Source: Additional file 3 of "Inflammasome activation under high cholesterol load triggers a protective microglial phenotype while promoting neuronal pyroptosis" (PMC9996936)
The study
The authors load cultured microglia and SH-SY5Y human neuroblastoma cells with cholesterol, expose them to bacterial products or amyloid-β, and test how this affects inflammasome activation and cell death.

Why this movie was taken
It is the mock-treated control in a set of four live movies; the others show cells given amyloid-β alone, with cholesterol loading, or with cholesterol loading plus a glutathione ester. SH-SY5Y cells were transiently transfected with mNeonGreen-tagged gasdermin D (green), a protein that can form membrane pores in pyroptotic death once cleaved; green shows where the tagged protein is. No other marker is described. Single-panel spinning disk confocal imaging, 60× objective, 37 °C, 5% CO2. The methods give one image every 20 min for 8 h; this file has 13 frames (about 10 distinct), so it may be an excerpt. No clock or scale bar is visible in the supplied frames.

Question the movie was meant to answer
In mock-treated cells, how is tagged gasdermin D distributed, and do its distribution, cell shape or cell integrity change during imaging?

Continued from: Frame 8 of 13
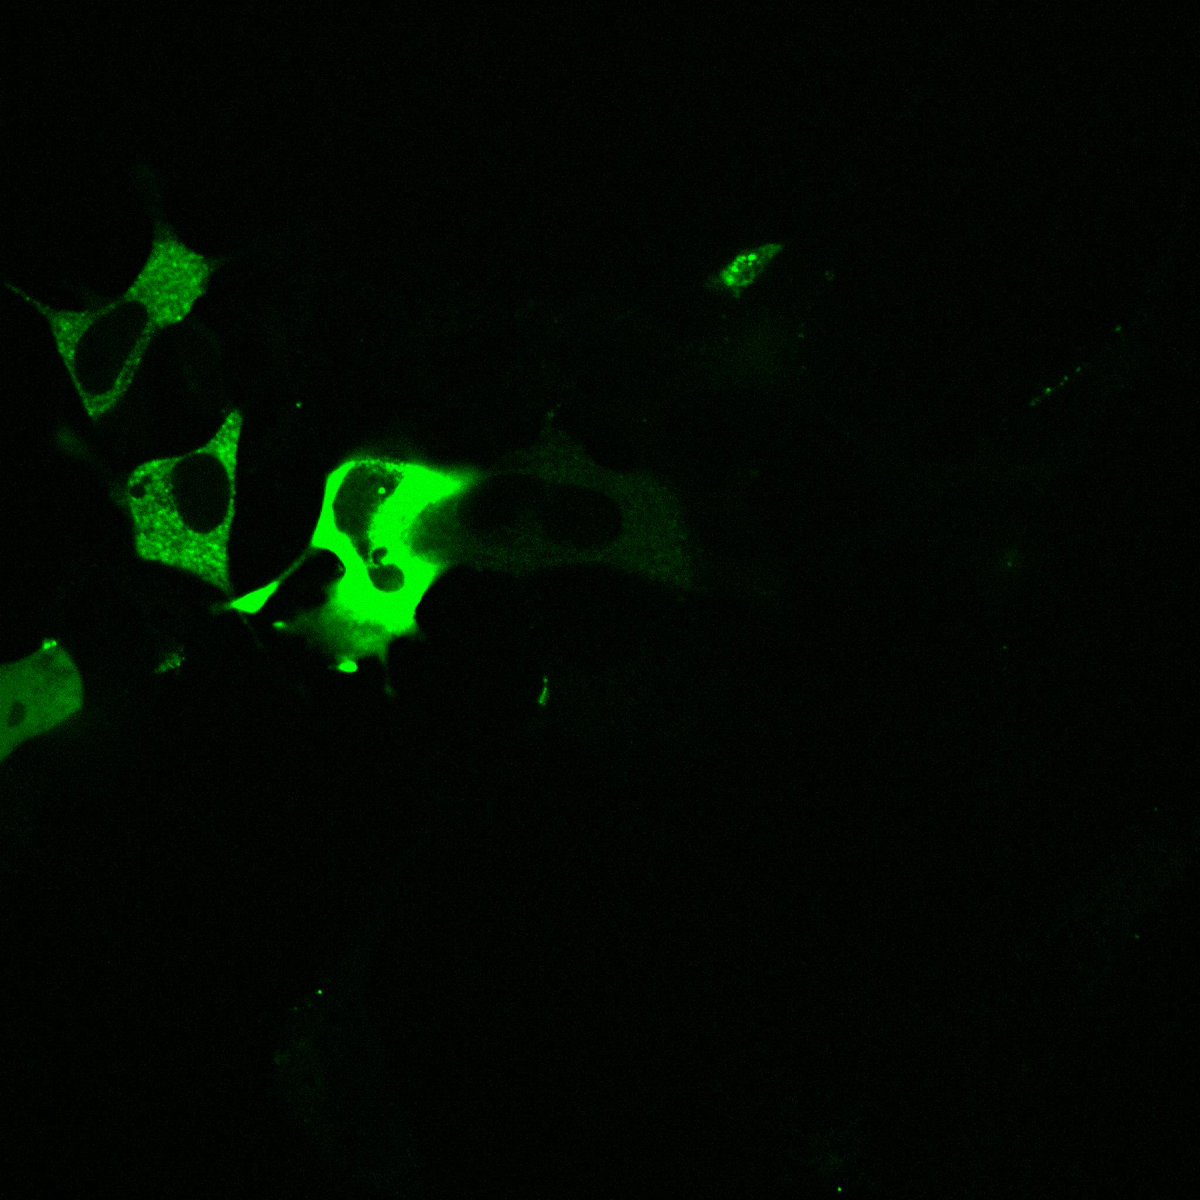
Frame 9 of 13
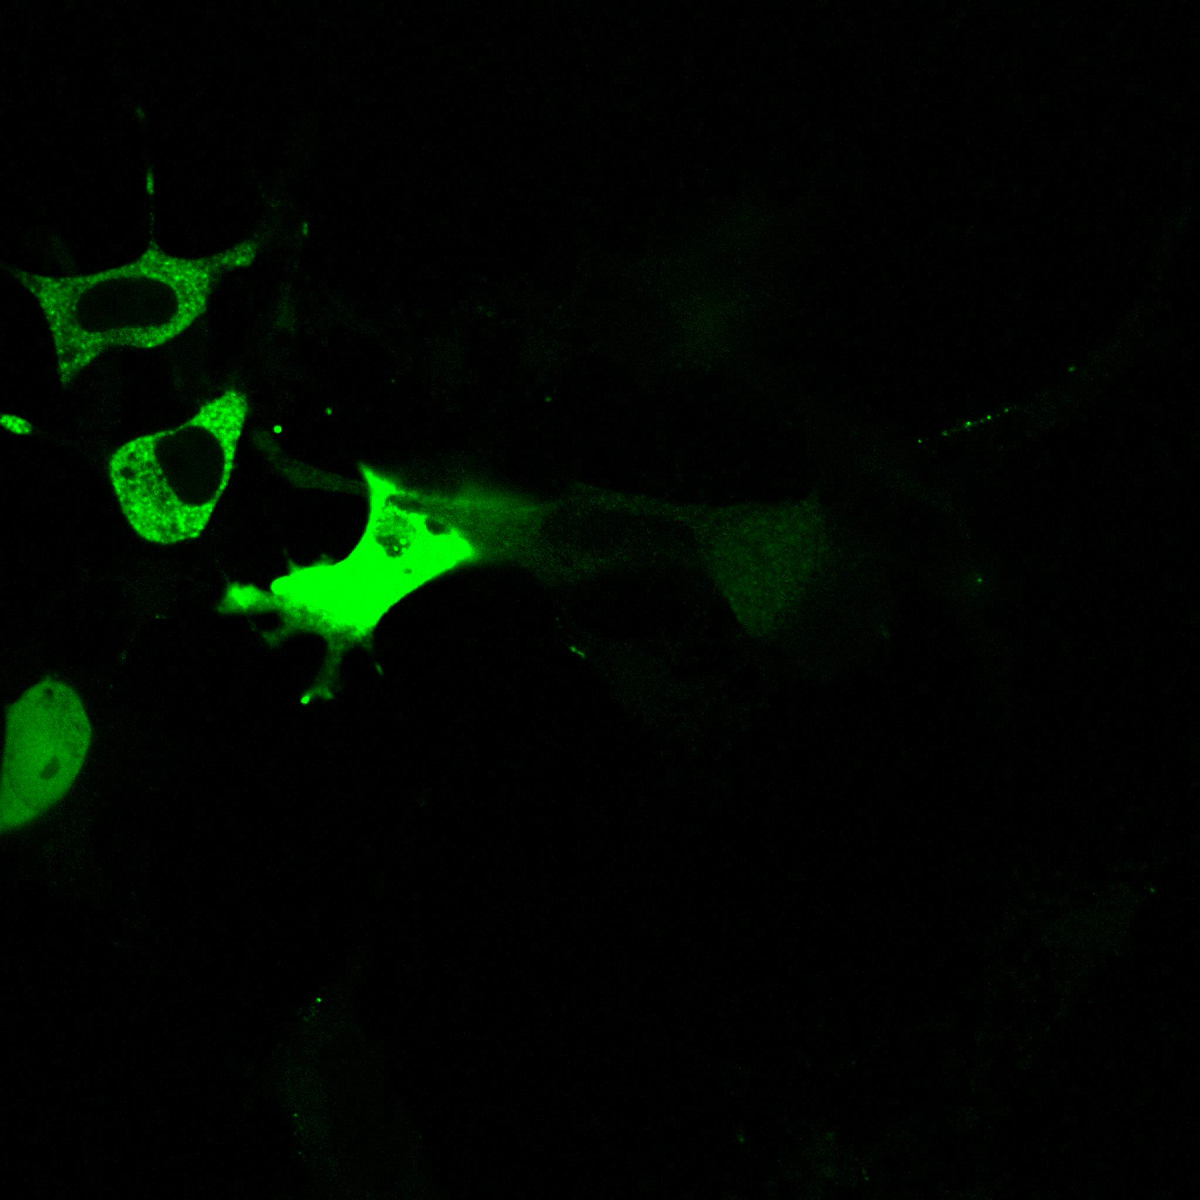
The mock-treated cells are still trading adhesions and arms, and gasdermin D stays cytoplasmic. The outer moderate expresser has drawn in its broad lobe, spread its cytoplasm around a reoriented nucleus and put out several arms, one of them a thin, beaded neurite-like process. Its neighbour has rounded along its lower side again as the heavy expresser's tethered foot came away, possibly because it lost that anchorage. Its small dark vacuoles persist, but dense granular cytoplasm and a clear, sharply bounded nucleus still argue against pyroptotic swelling.

The heaviest expresser has swung its body toward that side, with short spikes and branched arms at its lower edge. The large dark areas below its nucleus are no longer visible, so they were transient or have left the focal plane. Its dim partner has stretched away, and a faint process now emerges past the bright cell, probably the partner's.

The edge cell, now more in view, keeps a smooth outline and has brightened evenly by about half since the previous frame, while the outer moderate expresser has not. It is therefore gaining tagged protein or settling into focus, the reverse of leaking. Its small dark patch could be a nucleolus within a tag-filled nucleus, or a vacuole.

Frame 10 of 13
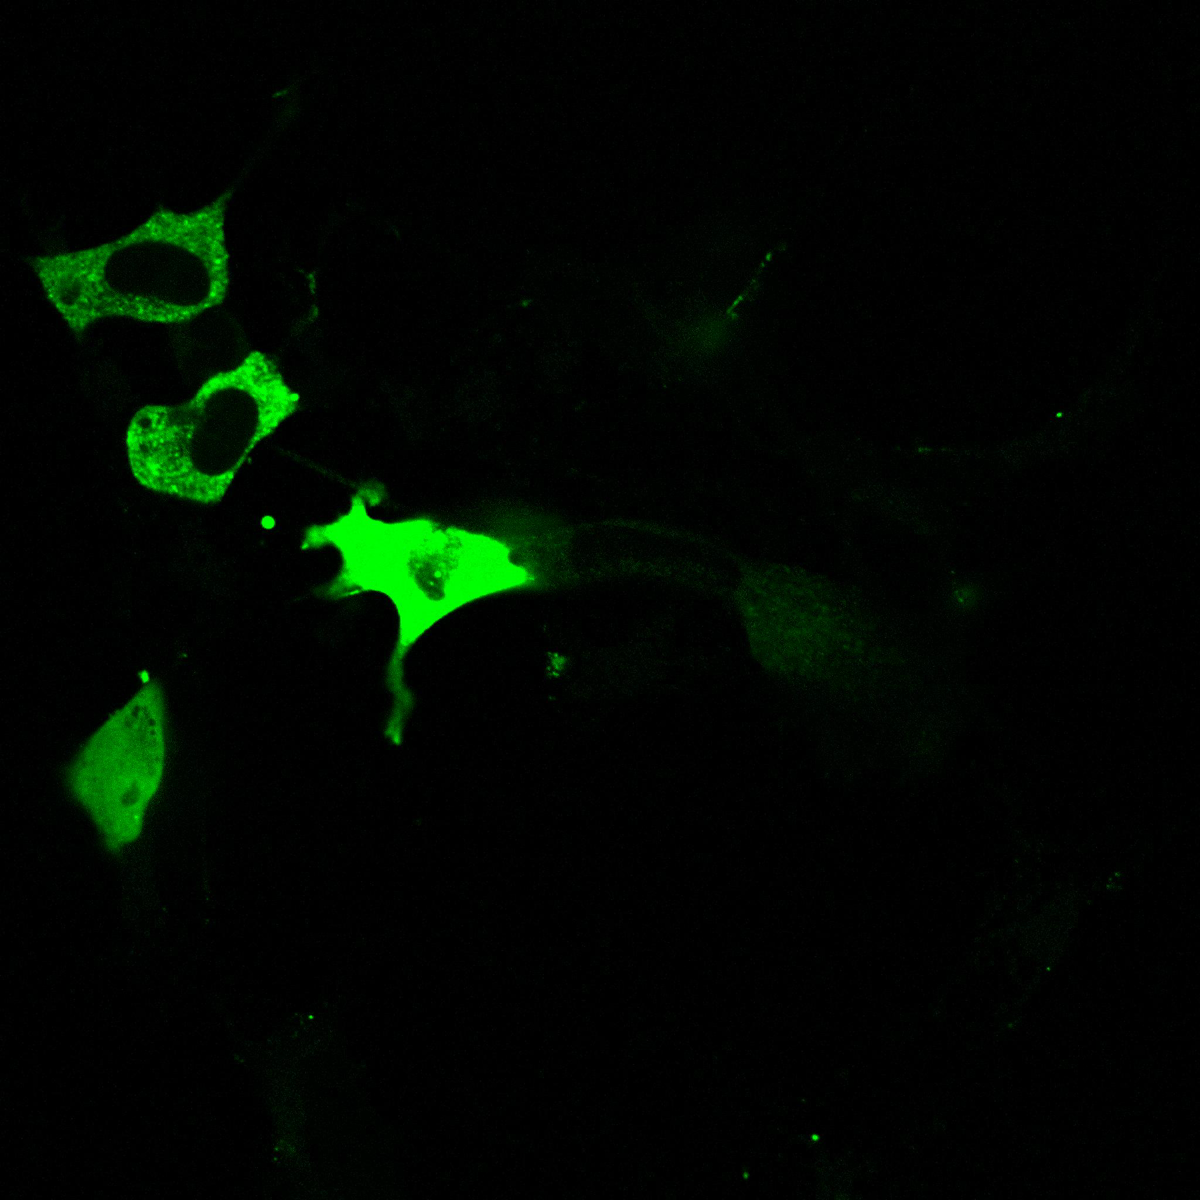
The mock-treated cells keep reshaping without lysing, and the edge cell now adds to that evidence. Fully in view, it has gone from a smooth oval to an angular, tapered body, as an attached cell under tension would, and its even signal has not drained away. An open, permeabilised cell would be unlikely to do this, so cleaved or free tag small enough to enter the nucleus better explains its diffuse pattern. Its dark patch persists, which fits a nucleolus, while the small holes near its tip are probably vacuoles.

The heaviest expresser has withdrawn its branched arms, swung its body back and kept one long trailing arm, probably still anchored. Its nuclear spots remain. The faint process reaching toward its neighbour has thinned to a strand.

Both moderate expressers still exclude gasdermin D from the nucleus. The outer one now extends a faint process from a corner toward a small bright tip, in place of its beaded upright one, which has either swung sideways or been replaced. The other has indented beside its nucleus, keeping its vacuoles without ballooning. A bright round droplet nearby could be a shed vesicle, but its source is unseen.

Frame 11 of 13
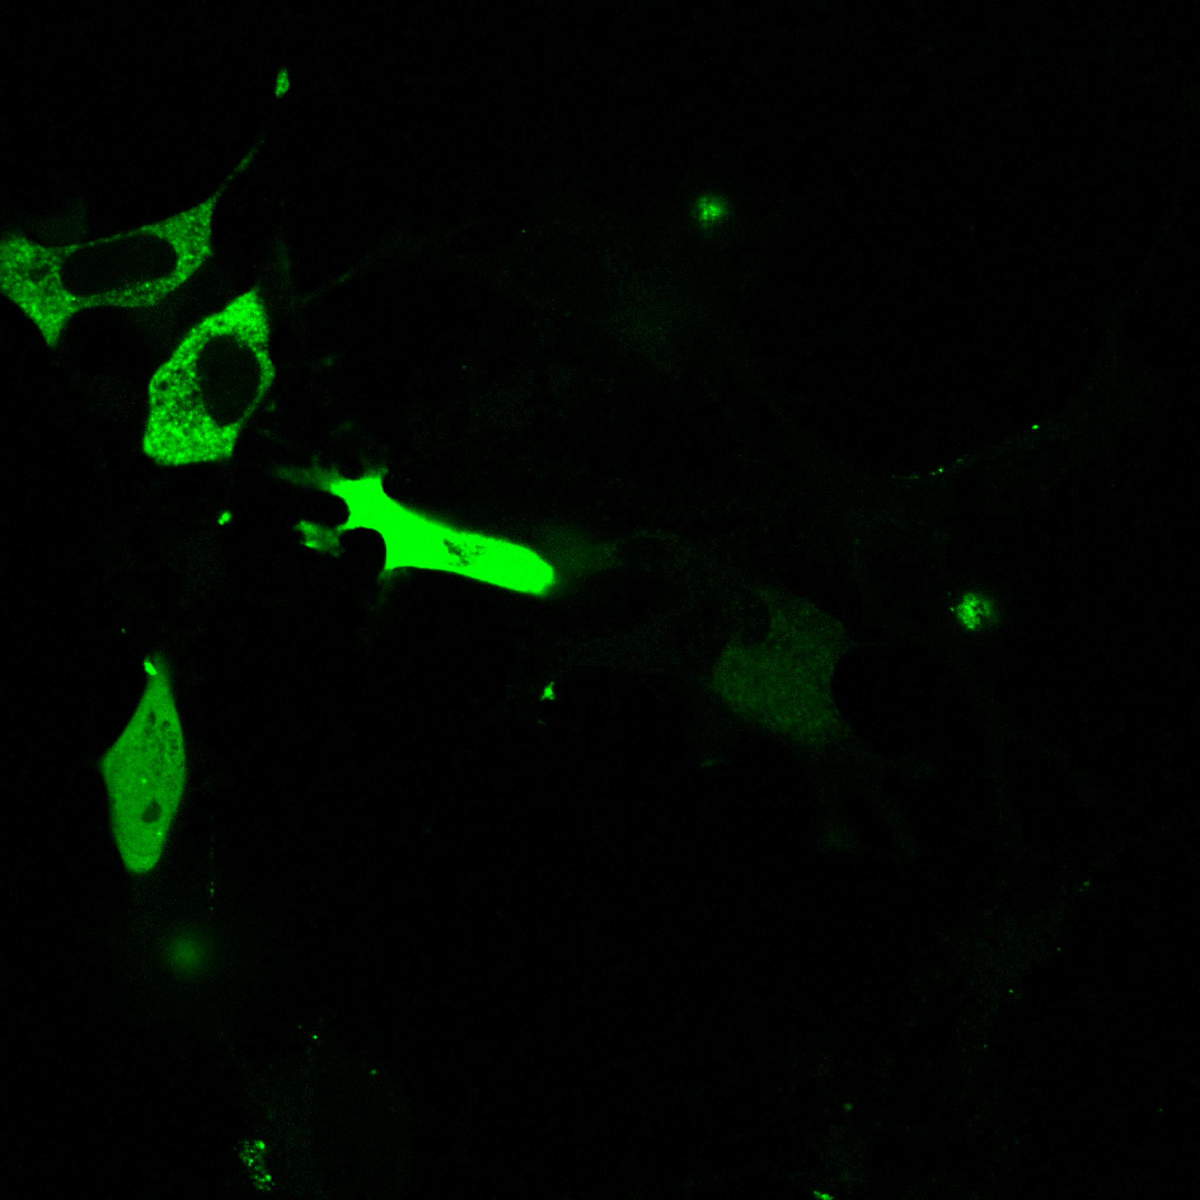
The heaviest expresser is contracting into a narrow, polarised body. Its long trailing arm is gone, presumably retracted, while branched arms and a broad foot remain at the end facing the moderate expresser, with deep concave edges that fit tension between adhesions. The dim nuclear area has shrunk to a mottled patch. Saturated cytoplasm overlying a squeezed nucleus probably explains this better than nuclear condensation, since the cell remains attached, elongated and full of tag.

The indented moderate expresser has filled out into a polygon, so that notch was reversible too. Several small dark vacuoles now dot its cytoplasm, but gasdermin D stays granular and outside the nucleus. Its outer neighbour has stretched, and its corner process has become brighter and beaded, pointing to a swollen tip, so the cell is probably maintaining this neurite rather than losing it. The edge cell has lengthened into a spindle with its diffuse signal and dark patch intact, further evidence against lysis. A faint, blurred round body lies below it, out of focus and unidentified. The dim partner has gained concave edges as its visible link to the bright cell faded.

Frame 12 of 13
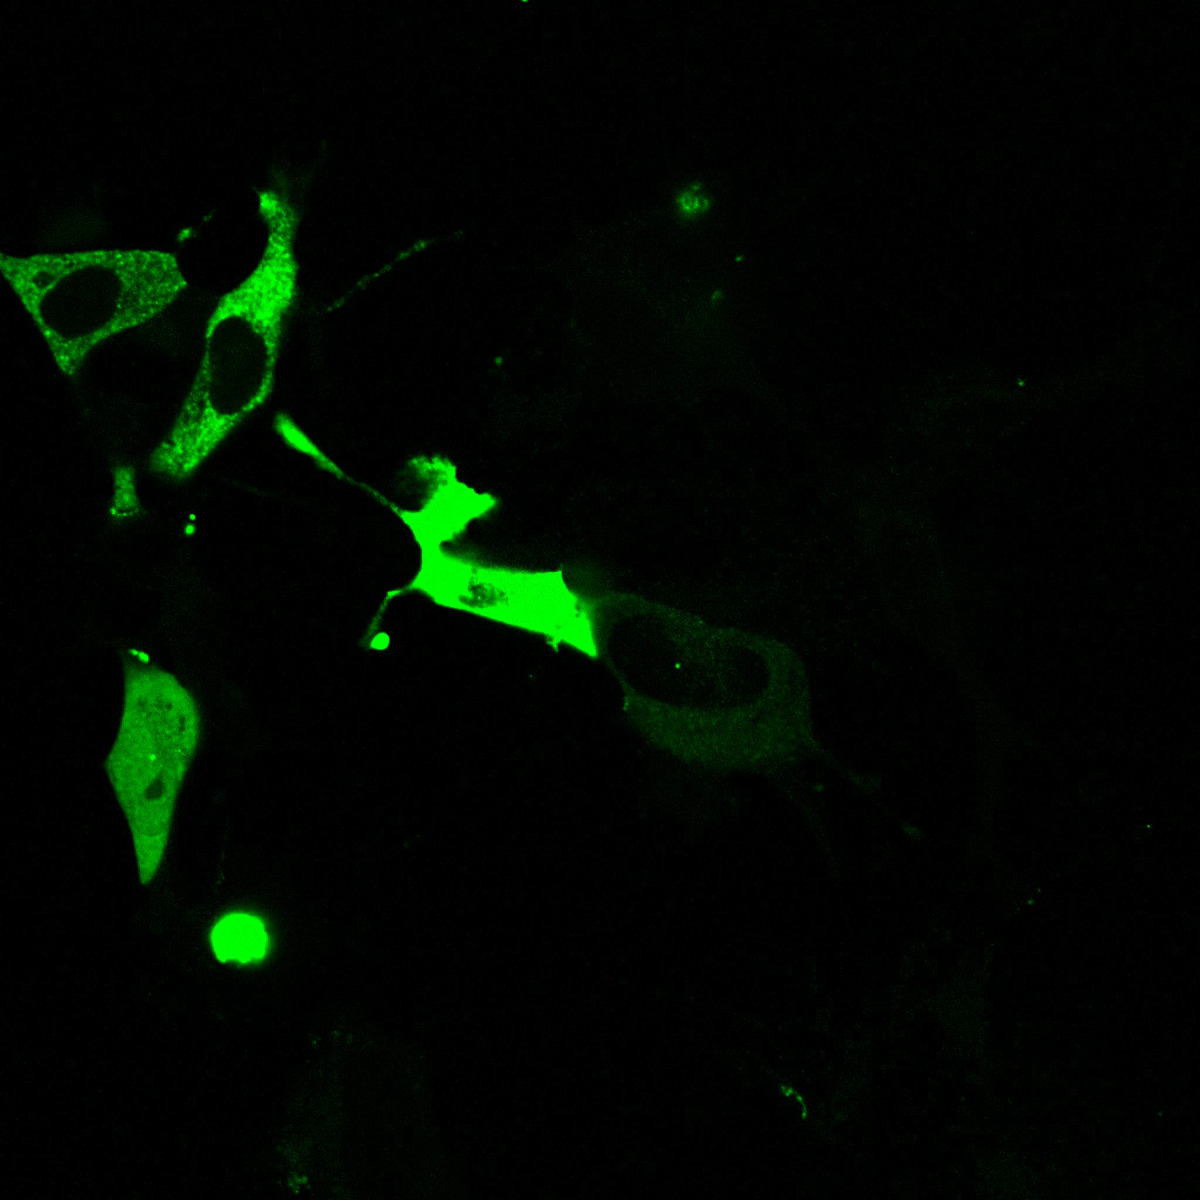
The mock-treated cells are redistributing their cytoplasm through new protrusions, with gasdermin D still cytoplasmic in both moderate expressers. The polygonal one has stretched into a bipolar cell, packing granular cytoplasm into a long upper arm, and its vacuoles are less distinct. Its outer neighbour has become triangular; a flared granular fragment beyond its lower arm could be a foot on an unseen process.

The heaviest expresser has spread a ragged lobe, probably a ruffling lamella, and widened at its opposite end. It also bears a thin, club-tipped tether and a bead-ended arm. Its nuclear area remains mottled without further shrinkage, which weakens the case for condensation.

Its dim partner has gathered its drawn-out body into a compact cell pressed against the bright cell's end, perhaps by contracting along their shared contact. Its large oval nucleus, seen in earlier frames, is clear again with a bright spot inside and faint cytoplasmic tag around it. The edge cell keeps its diffuse signal and dark patch as it reshapes. Below it, a blurred spot has given way to a saturated sphere, perhaps the same body entering focus; a dying cell or large fragment is possible, but no lysis is seen.

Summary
These mock-treated neuroblastoma cells keep crawling and reshaping while gasdermin D stays mostly in its resting, cytoplasmic pattern. In other work, the full-length protein is autoinhibited until caspase cleavage frees its pore-forming N-terminal half. From frames 3 to 12, two moderate expressers keep granular cytoplasmic signal and clear nuclear exclusion. That is about 3 h if frames are 20 min apart; no frame is repeated, but omitted ones cannot be ruled out.

They meet at frame 5 and are probably apart again by frame 6. One is rounded with vacuoles at frame 7, angular at 8, indented at 10 and bipolar at 12, so its shape changes are reversible. The heaviest expresser repeatedly extends and retracts arms, contracts at frame 11 and spreads a lobe at 12, without visibly losing signal. A dim neighbour meets it at frame 4, stretches away from it by 9 and is compact against it at 12. Adhesion and actomyosin tension probably drive this remodelling. A background cell stays roughly in place, so most displacement is real migration. An edge cell with diffuse signal becomes angular by frame 10. A saturated sphere of unknown origin appears at frame 12 and is replaced by a dim, granular body in the last frame.

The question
The movie answers partly, and clearly for the two moderate expressers: tagged gasdermin D remains granular, cytoplasmic and excluded from the nucleus, without a continuous surface rim (frames 3, 5, 8, 10 and 12). Cell shape changes continually, but no followed cell is seen to balloon persistently, empty or lyse. By contrast, the companion movie of cholesterol-loaded cells given amyloid-β includes a rounded cell with a surface rim that fades to a few bright spots. The edge cell differs, with diffuse signal throughout, yet it stays intact.

Saturation hides any membrane enrichment in the heaviest expresser. Lack of a rim is also weak evidence alone: in THP-1 cells carrying mNeonGreen inside gasdermin D, little signal reached the membrane during pyroptosis, while total fluorescence fell (PMC11427689). The moderate expressers' steady signal is therefore the stronger argument. Without a membrane-integrity dye or cleavage assay, small pores or cleaved protein cannot be excluded. Few cells are visible, and this possible excerpt neither establishes stability over 8 h nor, alone, tests amyloid-β or cholesterol.

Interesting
The edge cell's diffuse signal brightens about threefold from frame 5 to 12, while the outer moderate expresser stays level and the small dark patch persists. Free tag might be entering the nucleus as expression rises; focus could also contribute. Caspase fragments fit less well, since fractionation of HEK293 cells found the C-terminal one only in cytoplasm and the N-terminal one in cytoplasm, membrane and cytoskeleton (PMC12518871). I am fairly confident of the distribution, but not its cause. A nuclear dye, z-stacks and blotting for tag fragments would help.

The heaviest expresser remains motile despite its load, suggesting that abundant gasdermin D alone does not quickly kill it. Confidence is moderate, because only one such cell is followed. Unsaturated imaging across expression levels, with a membrane-impermeant dye, could test this, while z-stacks and a nuclear dye could resolve its indented, spotted nuclear region.

Retracting arms end in bright tips, and detached bodies appear, including the frame 12 sphere. Some could be migration remnants or shed vesicles, others dying cells. Confidence is low, because 20-minute sampling breaks their histories. Faster 3D imaging with a membrane marker, annexin V and a viability dye could separate these possibilities.

